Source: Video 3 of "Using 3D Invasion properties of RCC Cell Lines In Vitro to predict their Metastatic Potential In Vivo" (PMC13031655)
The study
The authors compare three human renal cell carcinoma lines (RCC10, RCC7 and 786-O) in 2D culture, as 3D spheroids in a gel, and in chick, zebrafish and mouse models.

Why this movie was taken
It is one of three time-lapse films, one per cell line, of the 3D spheroid invasion assay. RCC10 cells coated with magnetic nanoparticles (3000 per well) were grown for 3 days into a spheroid, then embedded in a collagen I (3 mg/ml) plus fibronectin (10 µg/ml) hydrogel with DMEM-F12 medium. No drug treatment is given for this movie. Single panel, greyscale transmitted light, no fluorescent marker; CELLCYTE X, 4X, one image per hour. The printed clock runs from 00:00 to 168:00 (hours:minutes, 7 days). Scale bar 100 µm. The cell line is known from the file caption only; it is not printed in the frames.

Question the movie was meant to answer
What do the spheroid and its cells do in the surrounding gel over 7 days, and if cells move, how far, how fast and along what paths?

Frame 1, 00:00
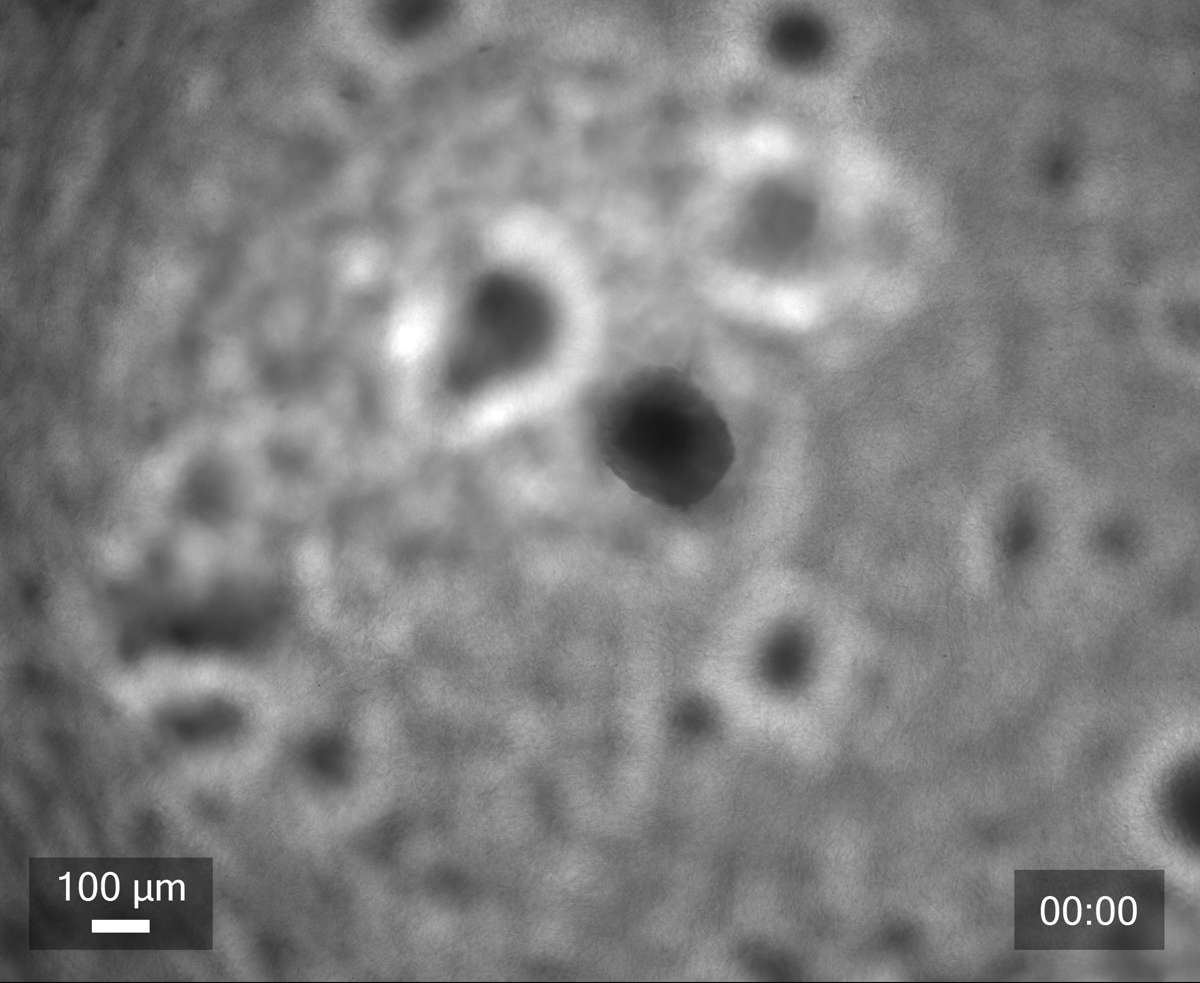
A renal carcinoma spheroid sits newly embedded in matrix, still a compact, self-contained mass with no cells visibly outside it. During three days of aggregation, the nanoparticle-loaded RCC10 cells have packed into a body about 230 µm across, held together presumably by cell-cell adhesions and cortical tension. Its edge is sharp and only slightly bumpy, as expected of rounded cells bound to their neighbours. The centre is darkest, where light crosses the most cells and probably the most nanoparticles; this darkness alone cannot show a hypoxic or necrotic core.

The surrounding collagen I forms a fibrillar scaffold and fibronectin adds further integrin ligands. In such gels, carcinoma cells can extend protrusions, grip and pull fibres, and squeeze through pores or cut them with matrix metalloproteinases. They may leave singly or as connected strands, or stay together if cohesion outweighs traction. The assay tests which of these RCC10 does, while growth and death also shape the spheroid's size.

No invasive strand or convincing protrusion is resolved at this starting point; a faint spike at the upper margin is ambiguous. The blurred, haloed bodies nearby lie outside the focal plane, and could be bubbles, debris or other aggregates, so they should not be counted as emigrated cells.

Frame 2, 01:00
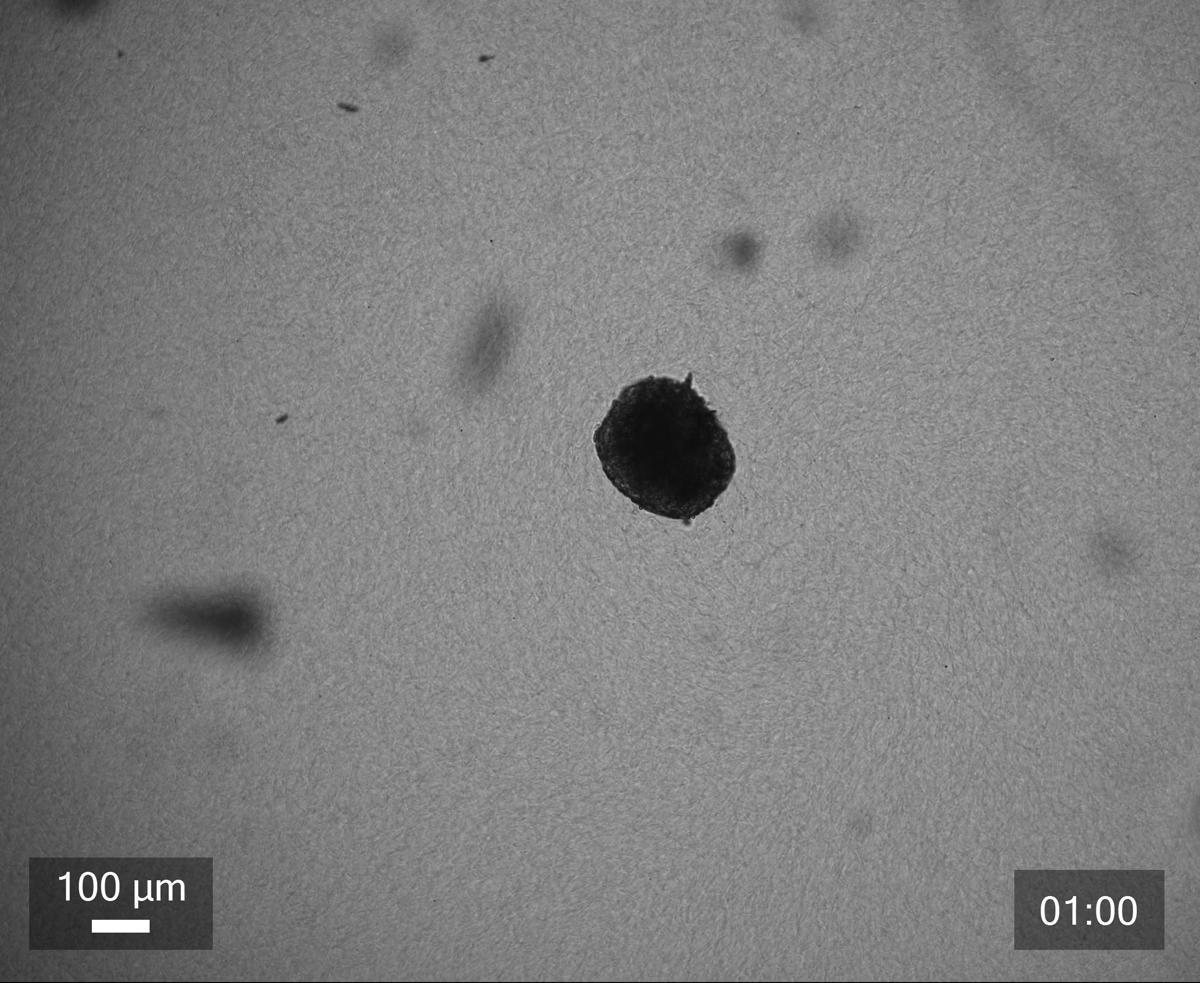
The spheroid has stayed cohesive through its first hour in the gel, with no cell visibly outside it. It is still about 240 µm across, and the small difference from before is within the uncertainty of the clearer optics, so neither growth nor compaction can be claimed. Its more uniform darkness likewise reflects the changed imaging, not a change in the cells.

Small rounded bumps, probably individual surface cells, now resolve along the margin. The upper spike is a real projection, roughly 20 µm long. Because it was already faintly present at the start, it may be a cell or fragment left from aggregation rather than a new invasive protrusion; a small knob at the lower edge is equally ambiguous.

A fine fibrous texture fills the surroundings, consistent with a collagen network, with no obvious fibre alignment towards the spheroid to indicate strong pulling. Most of the large haloed bodies noted earlier have vanished or faded, favouring bubbles or condensation over neighbouring aggregates.

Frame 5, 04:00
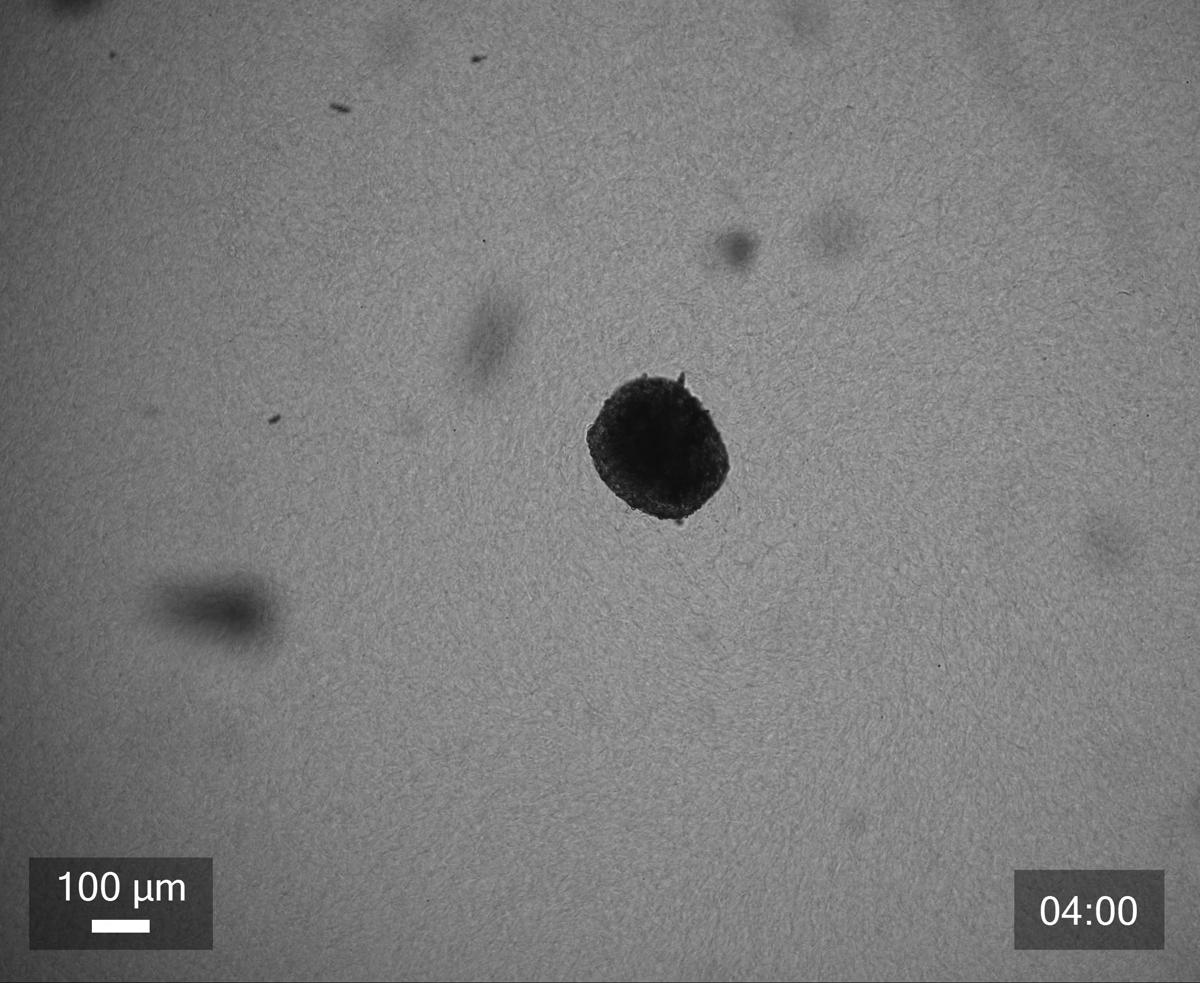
The RCC10 spheroid is still in a cohesive, pre-invasive phase four hours after embedding: no cell has visibly left it, and its diameter holds at about 240 to 250 µm. Its small displacement is shared by specks in the gel, so it reflects field drift rather than migration.

The upper spike and lower knob have kept their positions and roughly their lengths for three hours. A protrusion actively probing the matrix would usually extend, retract or branch on this timescale, so this favours attached cells or fragments left from aggregation. A tiny bump on the upper margin is clearer at 03:00 and 04:00, but focus varies enough that it cannot yet be called a new protrusion.

The surrounding fibres show no obvious radial alignment, giving no sign of strong traction. Surface cells may nevertheless be engaging collagen and fibronectin through integrins, and possibly producing proteases, but neither process is visible here. Cell-cell cohesion therefore still appears to dominate.

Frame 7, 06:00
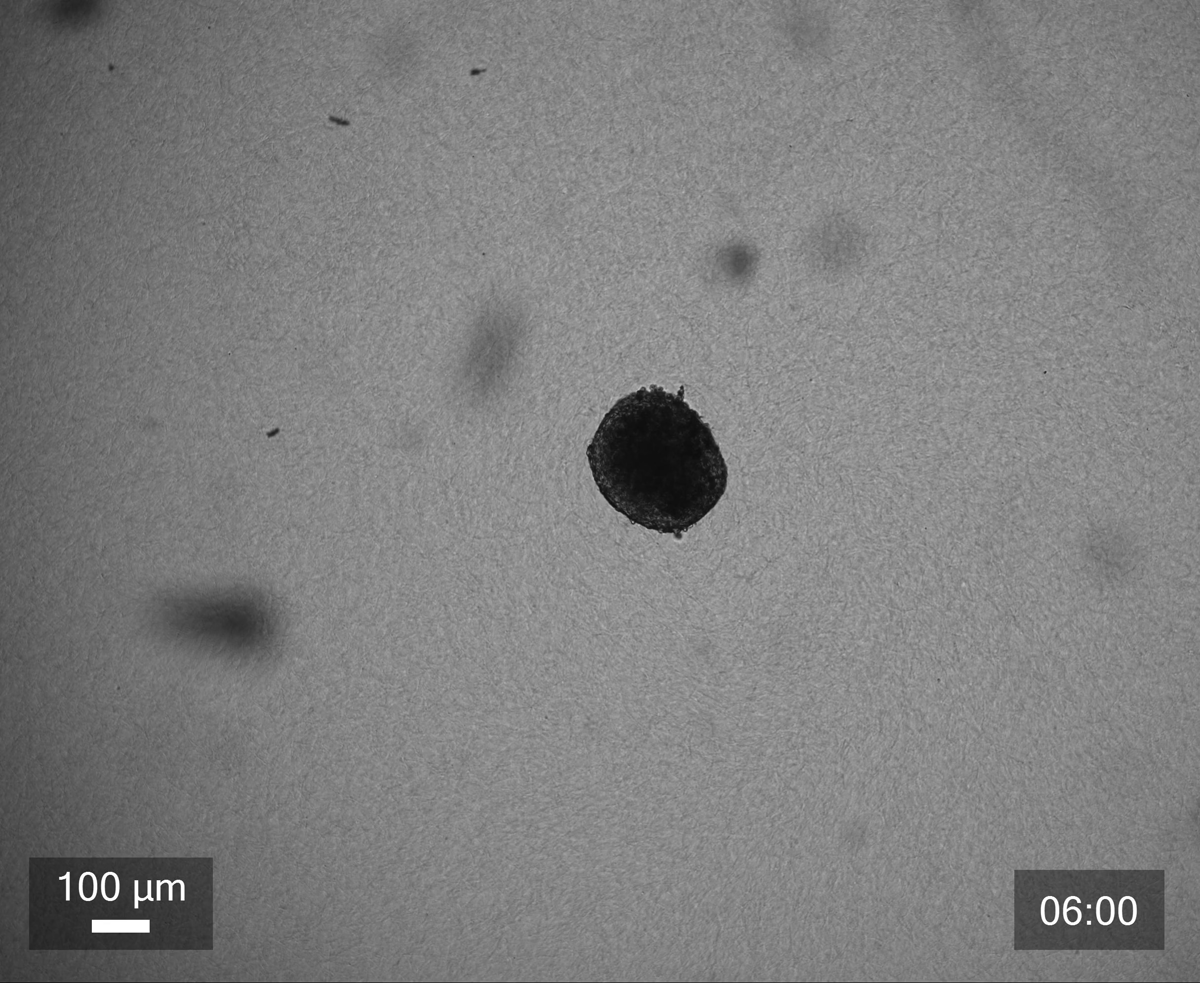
The spheroid's upper surface is beginning to roughen, the first local change that looks cellular, while the body stays cohesive at about 240 to 250 µm across. Between 04:00 and 06:00, several rounded bumps, each about the size of a cell, have emerged beside the spike. They become more distinct from hour to hour, so the tiny bump noted at 04:00 was probably the start of a real change, although sharper focus contributes to their clarity.

These RCC10 cells are probably rounding and loosening from their neighbours while still attached. That could precede invasion, but blebbing, division or shedding of dying cells would look similar at this resolution. Rounded buds with no tapering tips give no evidence yet of cells elongating along collagen. The spike now looks more beaded and has not lengthened, and the lower knob persists, again arguing against steadily advancing protrusions. No cell has separated into the gel, and the fibres show no clear radial alignment.

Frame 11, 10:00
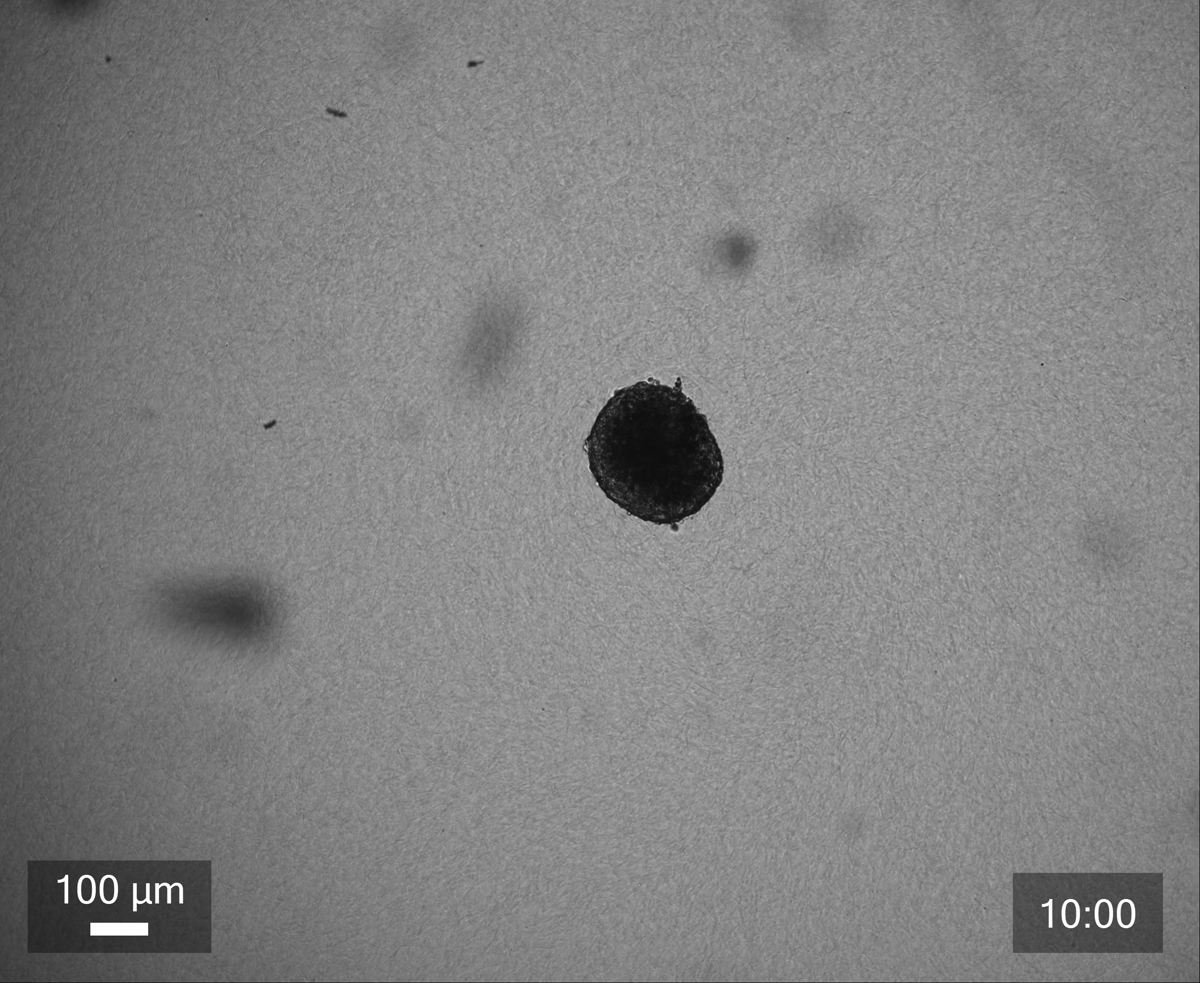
The RCC10 spheroid remains cohesive and pre-invasive at ten hours, and the surface loosening suspected at 06:00 has not progressed. The cluster of rounded bumps on the upper margin has become less prominent, leaving a few small, refractile bodies beside the persistent spike, while much of the adjoining edge looks smoother. My earlier reading of this roughening as a probable step toward cell release was therefore too strong.

Some surface cells may have settled back among their neighbours, as adhesion and cortical tension would favour, or transient blebs may have retracted. The remaining bodies could be rounded live cells or dying cells at the surface. A focus shift from about 08:00 adds bright rims, so refractility alone cannot indicate death.

The spheroid still measures about 235 to 250 µm across, giving no clear evidence of net growth or compaction. No tapered protrusion, detached cell or radial fibre alignment is visible, so any matrix engagement has not yet become detectable invasion.

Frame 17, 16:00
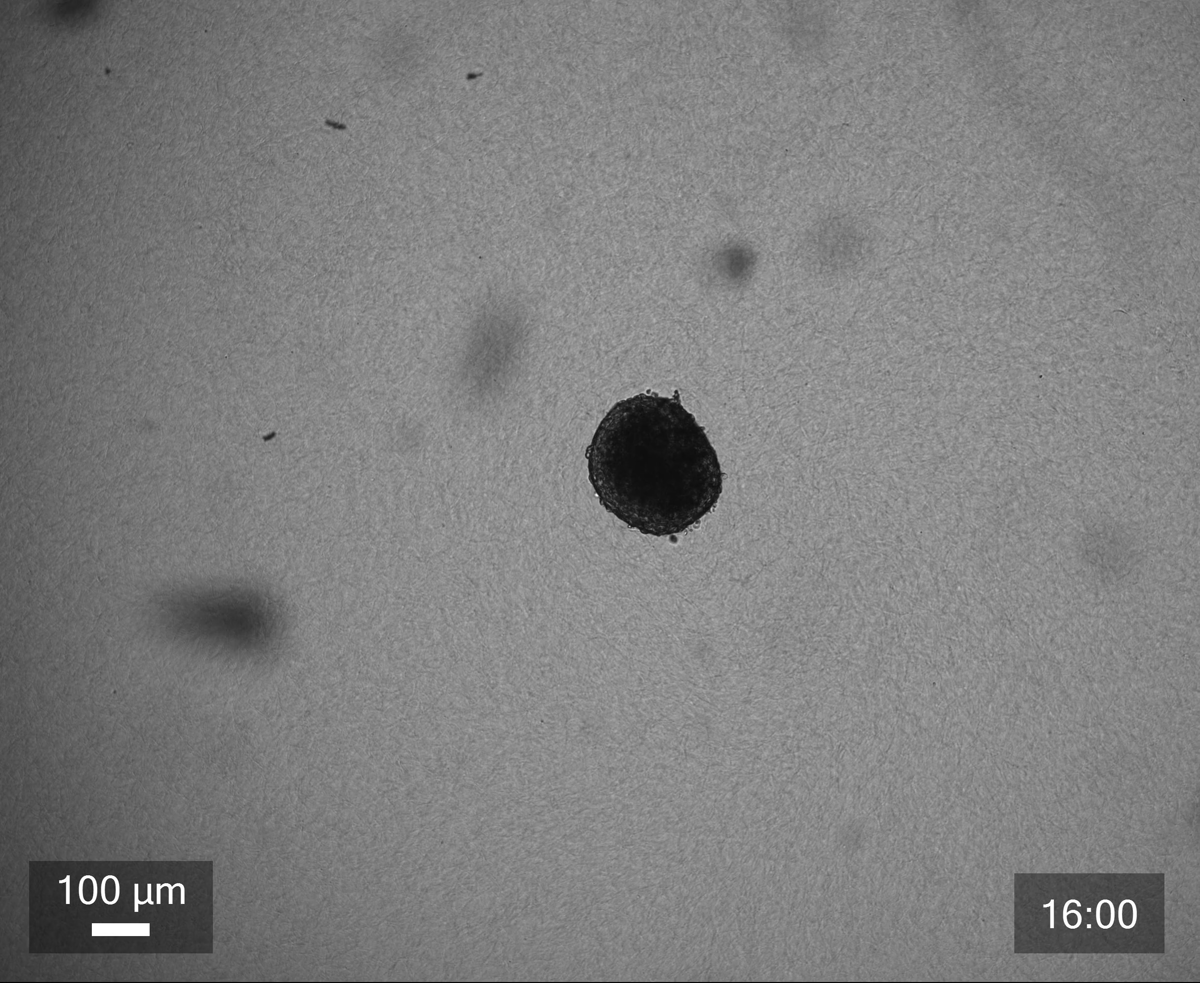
The RCC10 spheroid remains cohesive and non-invasive at 16 hours. Its diameter is unchanged at about 235 to 245 µm, so any division, death or compaction is either slight or in balance. The jump between 15:00 and 16:00 is shared by specks in the gel, so it is field movement rather than migration.

Only the surface changes, and only slightly. Small rounded bodies become somewhat more distinct along the upper and lower margins, while the spike and lower knob stay in place. The knob looks rounder and more weakly attached, which would fit a loosely bound or dying cell, but it has not moved off into the gel. These bodies do not elongate or taper along fibres, so they are more probably blebs, rounded cells or shed fragments than invading leaders.

The nearby collagen shows no clear radial alignment. Cells may still be building adhesions or proteolytic capacity, but this movie cannot distinguish such a lag from a lasting failure to invade.

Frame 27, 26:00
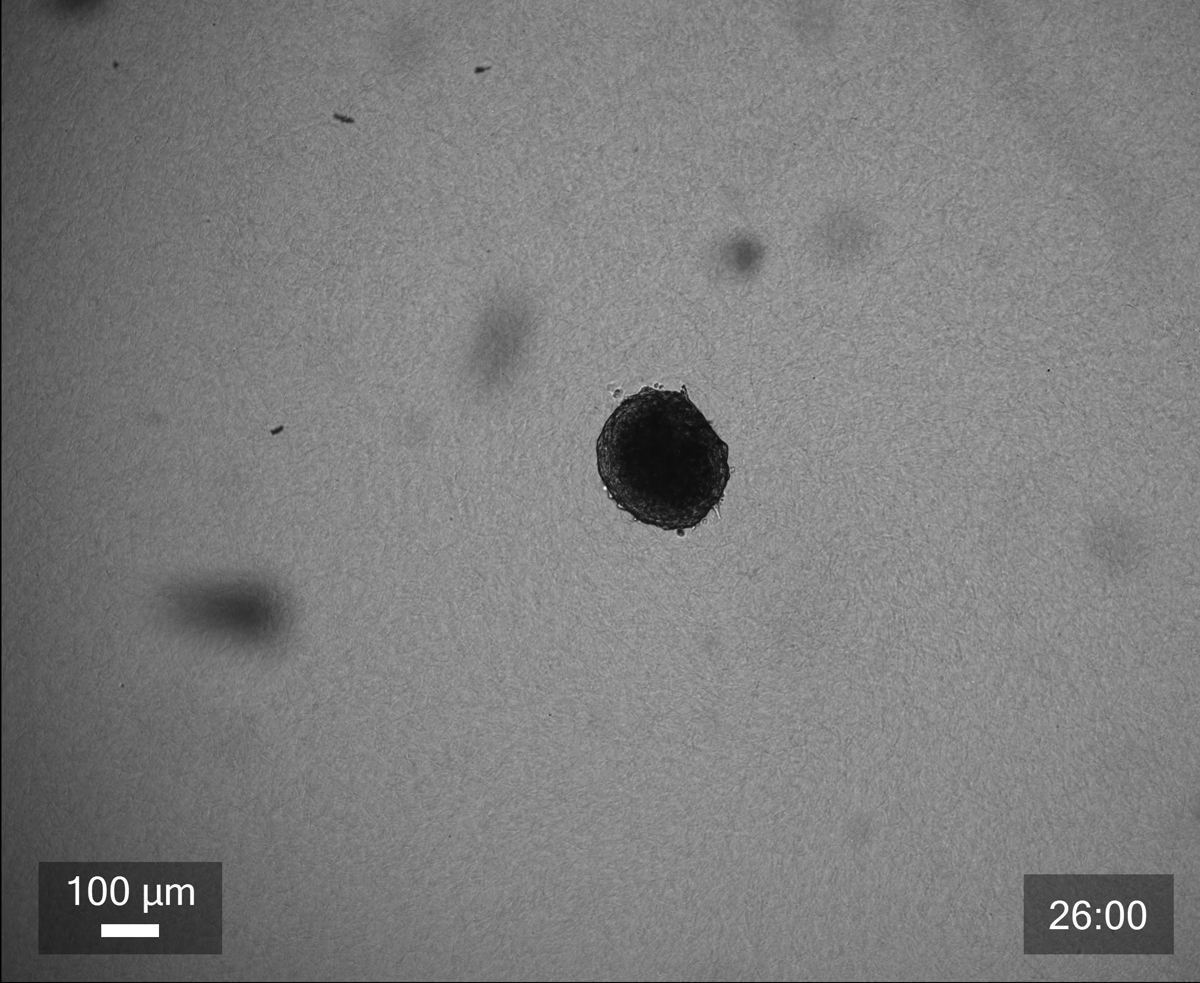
The RCC10 spheroid still holds together at 26:00, but its surface cells have begun to reach out as well as bud. On the lower flank of the spike's side, among small rounded bodies, a tapered process appears at about 25:00 and is some 20-25 µm long an hour later. This is the first new shape that looks like an actin-driven protrusion probing the collagen rather than a bud, though it is too young to show whether it will hold.

At the upper margin, a rounded, refractile body about 15 to 20 µm across appears between 19:00 and 21:00, then stays in almost the same place for five hours. Rapid appearance without onward travel fits a cell, or a large bleb, being pushed out or shed better than a cell crawling along collagen. It could be dying or a rounded live cell; its brightness cannot decide.

Elsewhere the rim cells look flatter and a rounded bump on one flank has disappeared, possibly as adhesion and cortical tension smooth the edge, though focus also affects this texture. The lower knob now lies closer to the body, weakening my suggestion that it was detaching. Diameter remains about 230 to 255 µm, and sustained invasion has not begun.

